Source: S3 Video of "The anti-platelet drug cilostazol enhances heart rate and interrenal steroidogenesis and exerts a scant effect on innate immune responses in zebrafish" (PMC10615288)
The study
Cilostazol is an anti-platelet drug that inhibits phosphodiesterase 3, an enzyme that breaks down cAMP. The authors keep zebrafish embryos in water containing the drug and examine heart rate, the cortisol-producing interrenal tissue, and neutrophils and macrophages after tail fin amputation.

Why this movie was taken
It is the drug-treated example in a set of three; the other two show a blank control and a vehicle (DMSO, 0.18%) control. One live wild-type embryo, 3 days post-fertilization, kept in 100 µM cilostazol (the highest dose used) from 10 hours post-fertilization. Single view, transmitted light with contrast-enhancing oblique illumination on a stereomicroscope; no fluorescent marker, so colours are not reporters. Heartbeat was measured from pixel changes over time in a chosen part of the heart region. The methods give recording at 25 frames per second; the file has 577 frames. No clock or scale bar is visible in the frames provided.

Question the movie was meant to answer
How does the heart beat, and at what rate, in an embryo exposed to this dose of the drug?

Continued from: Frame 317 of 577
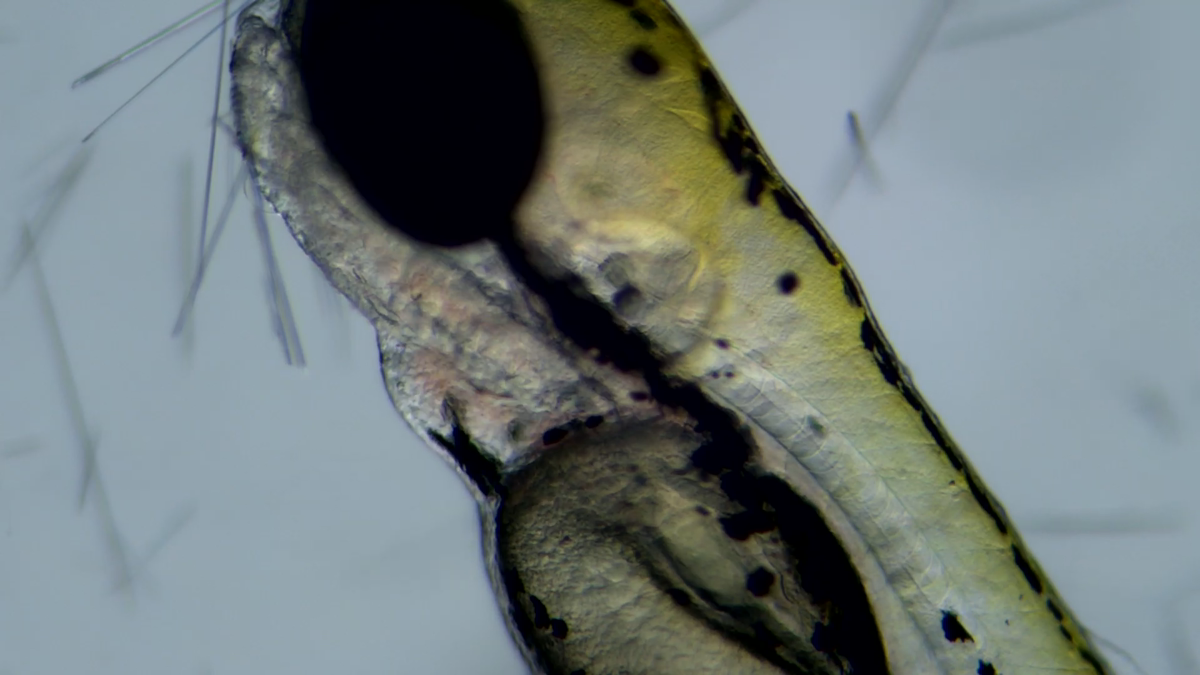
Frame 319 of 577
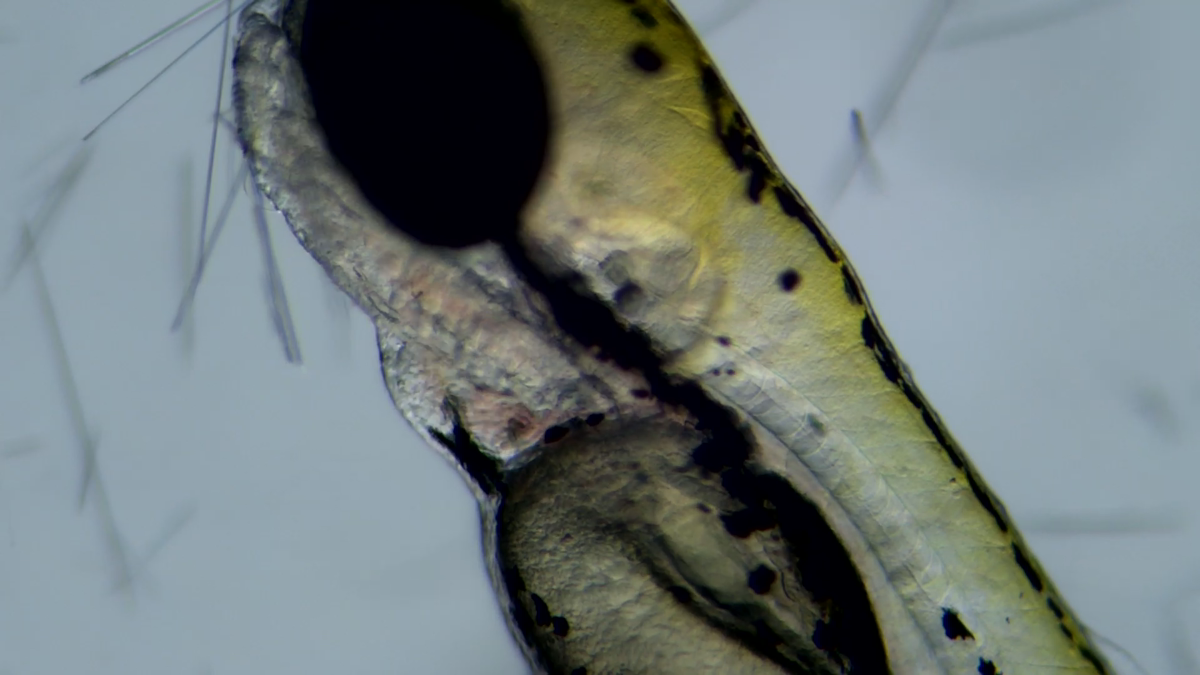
The atrium refills while the ventricle empties. The throat-side ventricle begins faintly pink, with only a small grey remnant of blood in the atrium. Dark red blood then gathers in the yolk-side atrium while pink lingers in the ventricle, and by the current frame the ventricle is pale and the atrium loaded. The ventricle never looks as red here as in other beats, probably because its fullest moment fell between two recorded frames.

The atrial muscle has probably cleared its calcium and relaxed, letting venous blood enter, while ventricular shortening closes the valve between the chambers and may help draw blood into the atrium. PKA-driven calcium uptake would quicken such relaxation, but the speed here is not proof of a cilostazol effect.

The head shifts slightly, too little to redistribute the tint this way. Passing from a filling ventricle to a loaded atrium in two frames is what a beat of about 4.4 frames predicts.

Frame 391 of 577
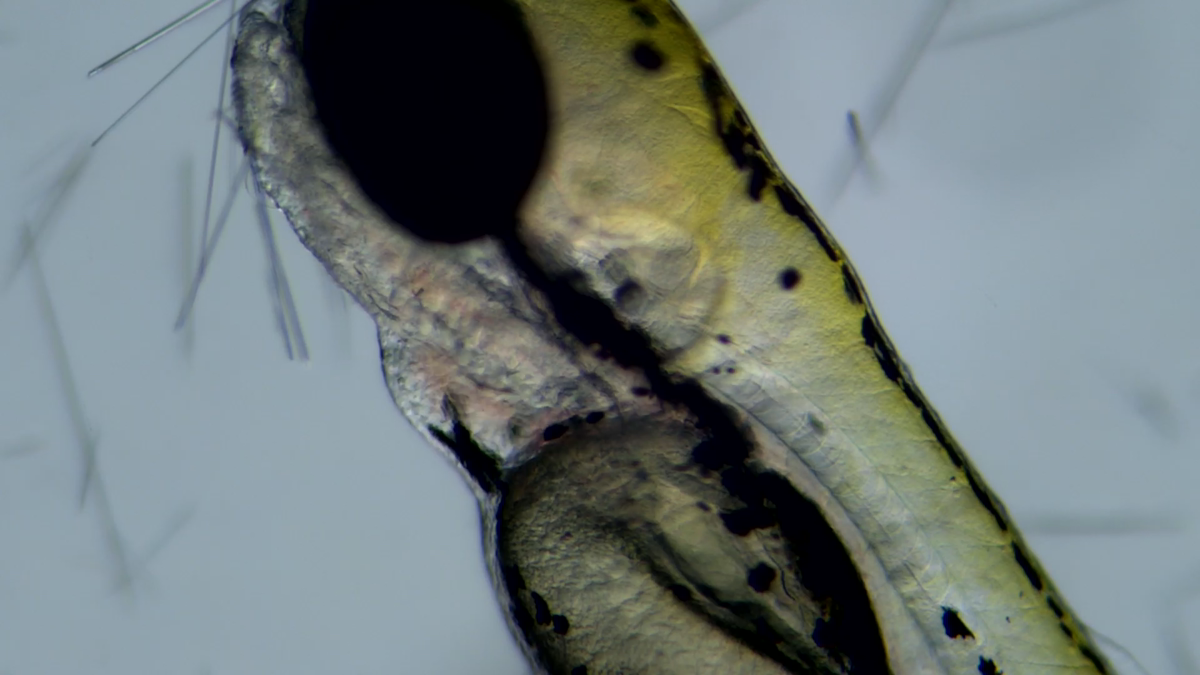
The heart keeps alternating between its two chambers for about sixteen more beats. The yolk-side atrium is loaded at the start, empties into the ventricle, and refills as the ventricle pales, over and over. In the current frame the atrium is nearly empty and the ventricle moderately red. The previous filling was four frames earlier, so the ventricle is at or just before its fullest moment.

Repeated full and pale states in both chambers imply that the muscle still relaxes between contractions under cilostazol, probably as calcium is pumped back into stores.

The spacing of ventricular fillings remains four or five file frames, and neither chamber shows a skipped or doubled beat. The pacemaker's pace has therefore not drifted since the early part of the movie, as expected if the embryo has settled to a steady state after more than two days in the drug. A fast rate at 25 frames per second still does not show on its own that cAMP drives it. The pericardium does not visibly swell.

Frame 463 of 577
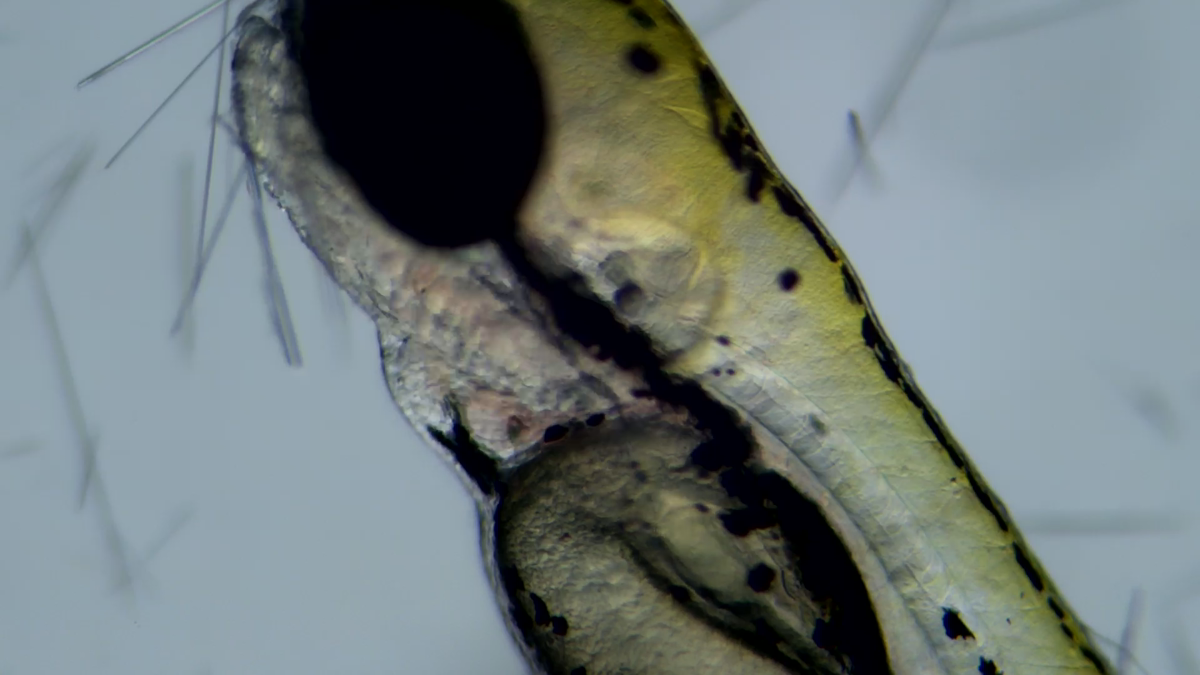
The heart continues to exchange blood between its chambers, through about seventeen beats, while the head makes one small movement. The atrium empties into the ventricle, reloads as the ventricle pales, and repeats this every four or five file frames. By the current frame the atrium is loaded beside a pale ventricle.

The pace, about 4.4 file frames per beat, is the same as before, and no beat is dropped. At 25 frames per second this means about 5.7 beats per second, against about 2.9 published for this age at 27 °C (PMC13262856). Part of that excess could be warmer water or fast playback, so cAMP-driven acceleration stays unproven.

Late on, the head dips and recovers within a few frames while the needles in the water hold still, perhaps a weak muscle twitch. The ventricle fills on schedule afterward, so the beat is not visibly interrupted, though such motion could disturb a pixel-based rate trace.

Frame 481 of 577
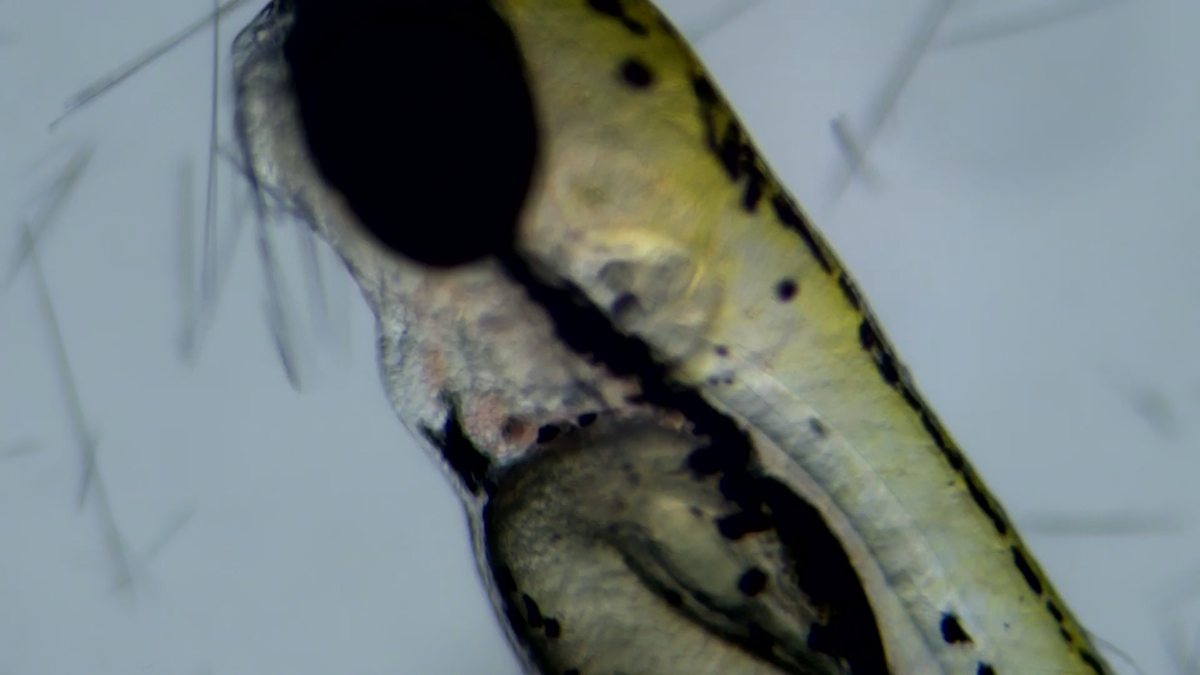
The heart runs through about four beats here. The loaded atrium empties into the ventricle, which reddens, then pales as the atrium refills, and this repeats with ventricular fillings four or five file frames apart. The last filling comes just as the head starts to move, and by the current frame the atrium is loading again while some pink lingers in the ventricle.

The rhythm has not slowed or sped up relative to earlier, so each pacemaker impulse still reaches the ventricle. At 25 file frames per second the beat of about 4.4 frames means about 5.7 beats per second, fast for this age, though the playback speed is uncertain.

At the end, the head jerks and blurs, displacing nearby needles, probably through a muscle twitch. Atrial filling continues through it.

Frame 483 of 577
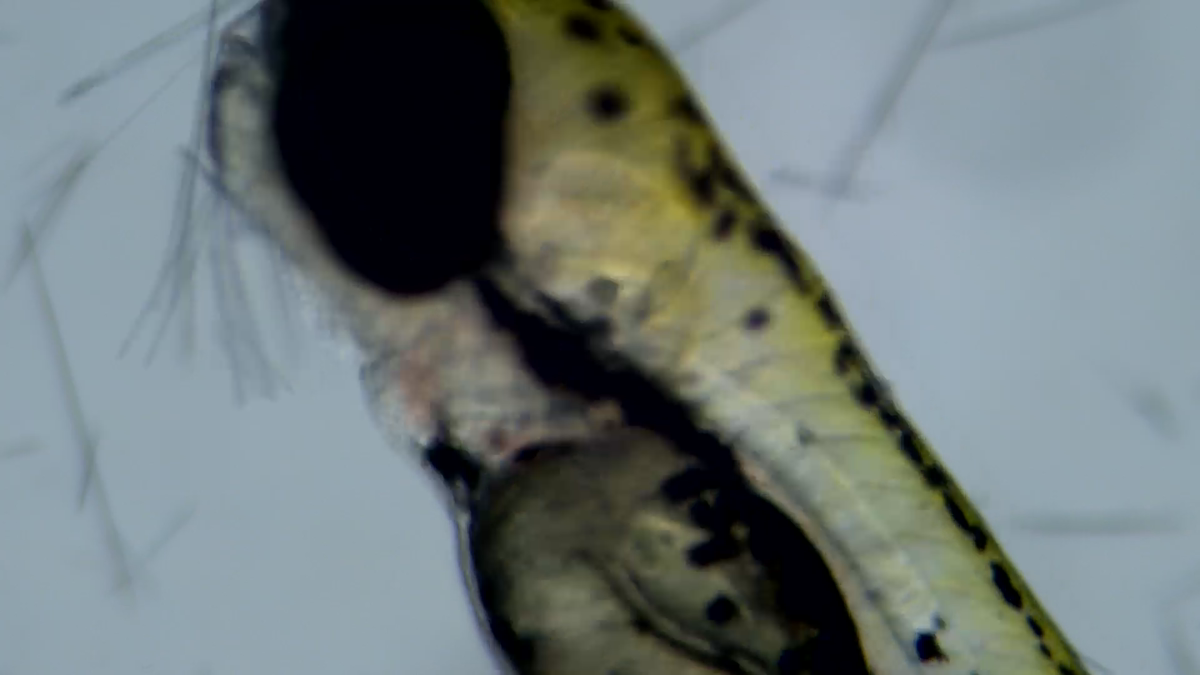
The embryo makes an active body movement, probably a brief swimming or startle-like contraction. The head, yolk and front trunk all shift and the body rolls: melanophores that lay in profile along the back now face the viewer more, while those under the heart become partly hidden. Most of this happens in the last step. Needles beside the snout and back are swept aside while distant ones stay put, which argues against a stage bump or bulk water flow and strengthens the muscle-twitch reading.

Underneath, hindbrain and spinal neurons probably drove motor neurons to release acetylcholine onto fast trunk muscle. If so, neuromuscular function persists under cilostazol, whatever triggered the movement.

The heart beats on through it. Blood leaves the yolk-side atrium and the throat-side ventricle reddens, about four frames after its previous filling and so on schedule. The roll changes the view through both chambers, so the depth of the tint cannot be compared with earlier beats, and a pixel-based trace would register the movement as a large artefact.

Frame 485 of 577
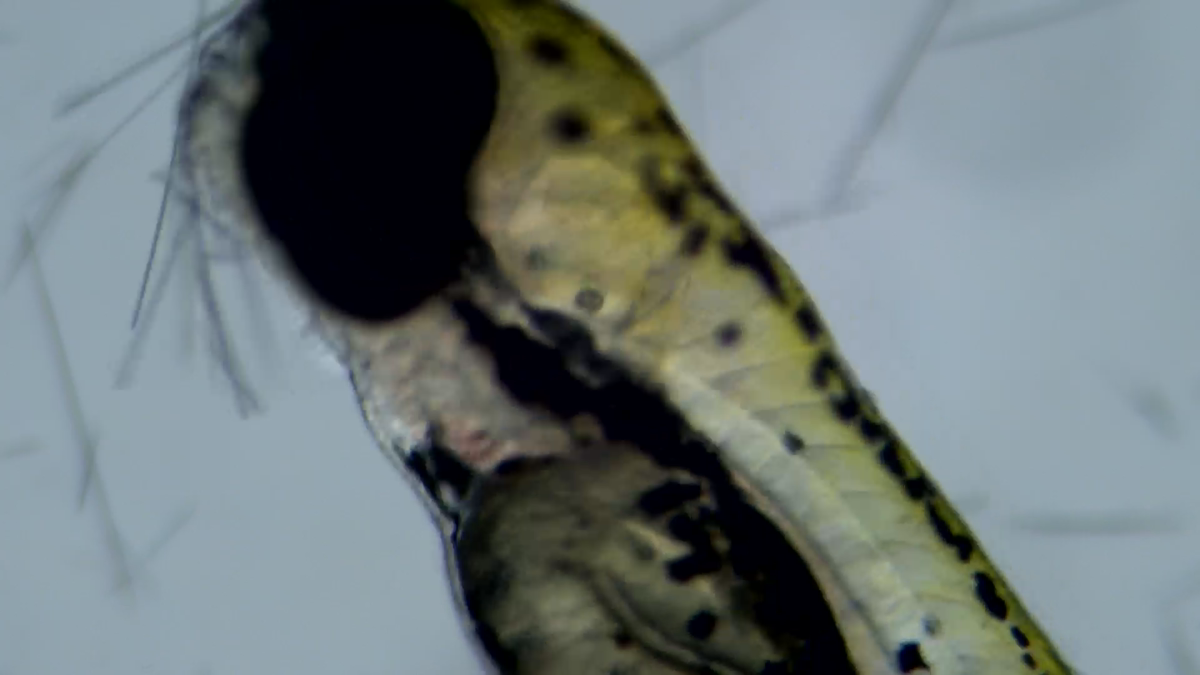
The embryo is still moving: its head swings ventrally and back toward the yolk, and the front trunk follows over a shorter distance. The body is therefore bending or pivoting rather than being carried as a block. The ear and its otoliths come into clearer view, as do the notochord and the segment boundaries of the trunk muscle, so the roll is probably continuing. Needles around the snout swing as it moves, while distant ones stay put. This may be continued axial muscle contraction or passive recoil after the twitch, and the frames do not separate these.

The heart keeps beating through the movement. Throat-side tint fades while a red patch strengthens against the yolk, so the ventricle empties as the atrium fills. The same phase was seen four frames earlier, which is what a beat of about 4.4 frames predicts. The rolling body alters the light path through both chambers, so the match rests on the order of the changes, not on how strong the tint is.

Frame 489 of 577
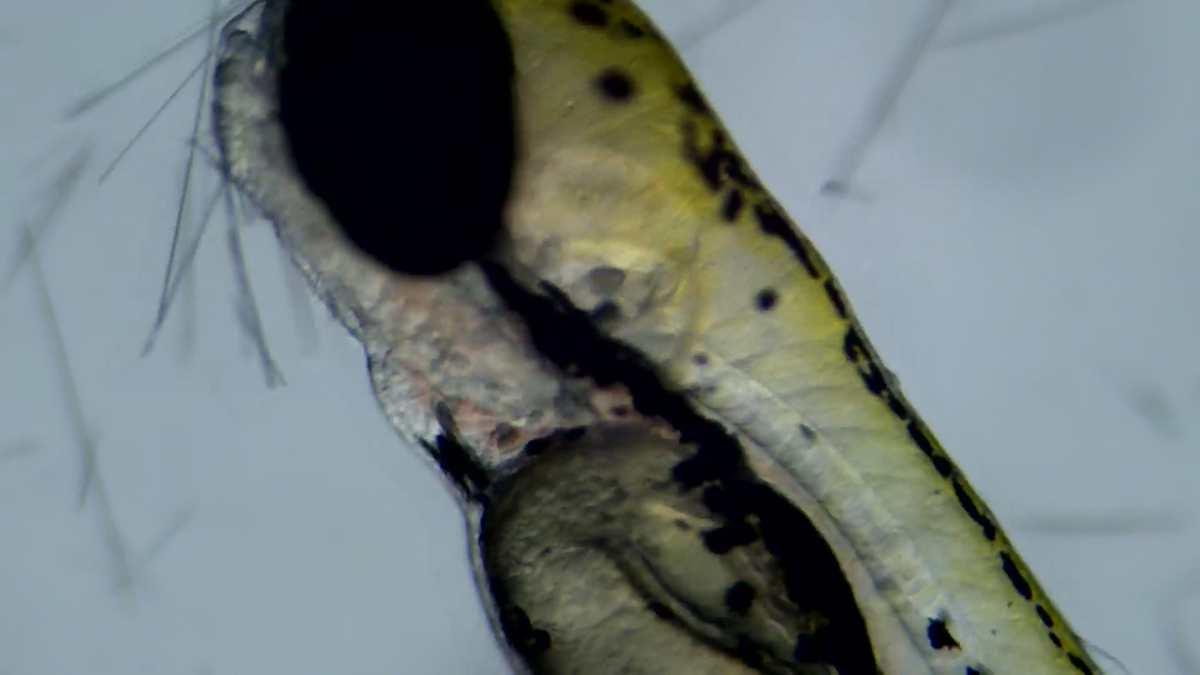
The embryo is coming out of its movement, rolling back toward a side-on posture. The eye outline, lobed at first probably because the far eye showed behind the near one, becomes a single oval, and the back melanophores return to a narrow row in profile. The head swings dorsally and forward, reversing its last displacement, with the trunk and yolk shifting less. Most of this happens within about two frames, then the body nearly settles. Loose needles at the snout are carried along while distant ones stay put.

The axial muscle has probably relaxed as calcium returned to its stores, letting the notochord and stretched tissues recoil. A contraction on the opposite side would look similar, because swimming bends alternate.

The heart completes another transfer meanwhile: the atrium is red against the yolk, tint then appears on the throat side as it pales, and by the current frame the atrium is reloading with a trace of pink left in the ventricle. A small red patch near the front of the yolk may be a vein entering the heart. The beat therefore keeps its pace through the whole movement.

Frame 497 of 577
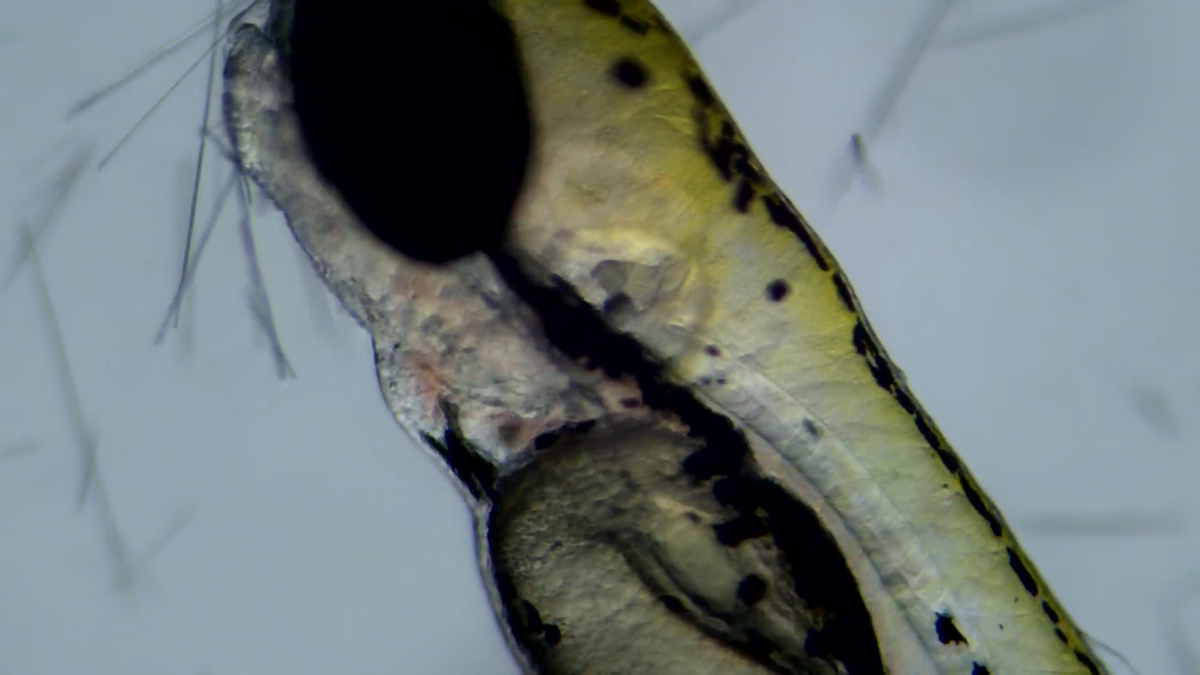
The embryo settles after its movement. Its head and front trunk drift a little further dorsally and forward, slow down and almost stop by mid-interval. This gradual decay is more like elastic recoil of relaxed axial muscle than a new contraction, although slow muscle tone could contribute.

With the view steady again, the heart can be read clearly. The throat-side ventricle reddens as yolk-side tint fades, then pales while blood loads the atrium. The ventricle then fills again, and in the current frame it is red beside a small grey atrial remnant. Excitation, relaxation and atrium-to-ventricle transfer therefore persist after the movement.

The ventricle refills after four to five file frames, the same spacing as before the movement, so the twitch left no visible pause, slowing or catch-up acceleration. At 25 file frames per second the beat of about 4.4 frames means about 5.7 beats per second, unusually fast for this age. cAMP-driven pacemaker acceleration is possible, but so is speeded-up playback, and one embryo cannot separate them.

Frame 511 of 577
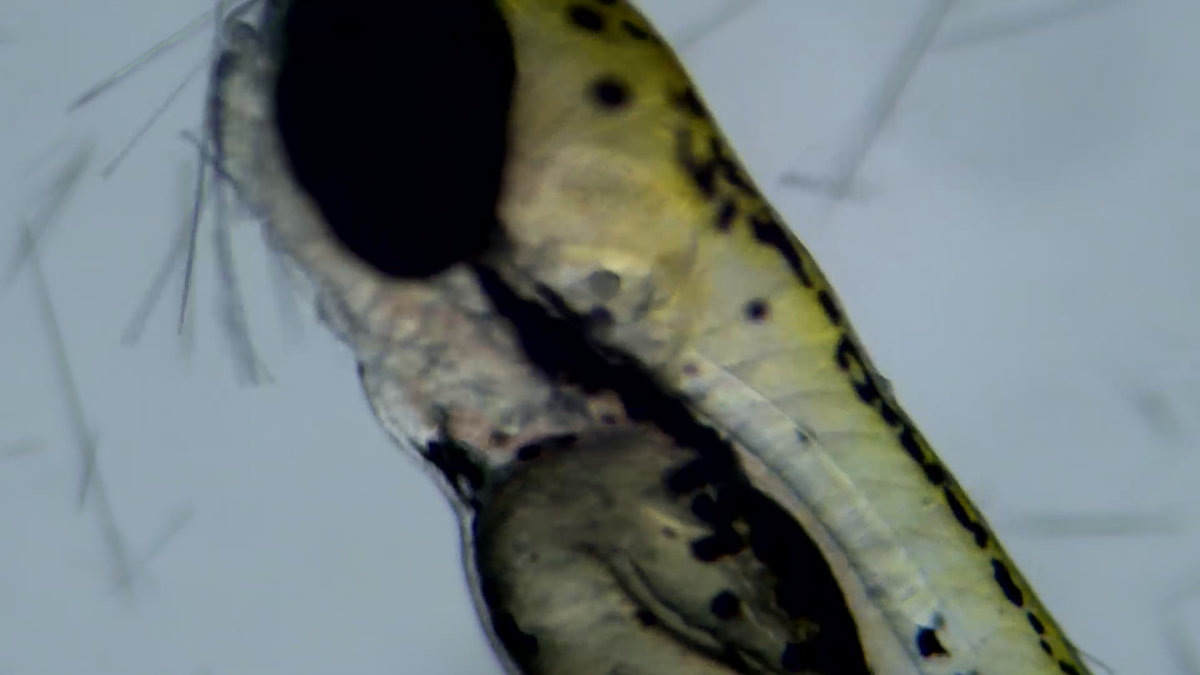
The embryo stays still for most of this stretch, then begins a second large body movement, so the earlier one was not a one-off. Head, yolk and front trunk shift ventrally over the last few frames and back melanophores turn slightly off profile as the body rolls. A needle floating beside the back swings round while distant ones hold still, which points to axial muscle rather than a stage bump. Hindbrain and spinal circuits probably drove it, spontaneously or after touch or vibration.

The heart beats about three times meanwhile. The ventricle starts red, the atrium loads as ventricular tint fades, and the ventricle reddens again, four or five file frames apart. It is full once more as movement starts, and in the current frame the yolk side is tinted and the throat side pale, so the atrium is loading on schedule despite the roll.

The spacing has not changed as the embryo goes from rest into movement. The pace therefore appears to be set by the pacemaker and not visibly by activity, over these few beats.

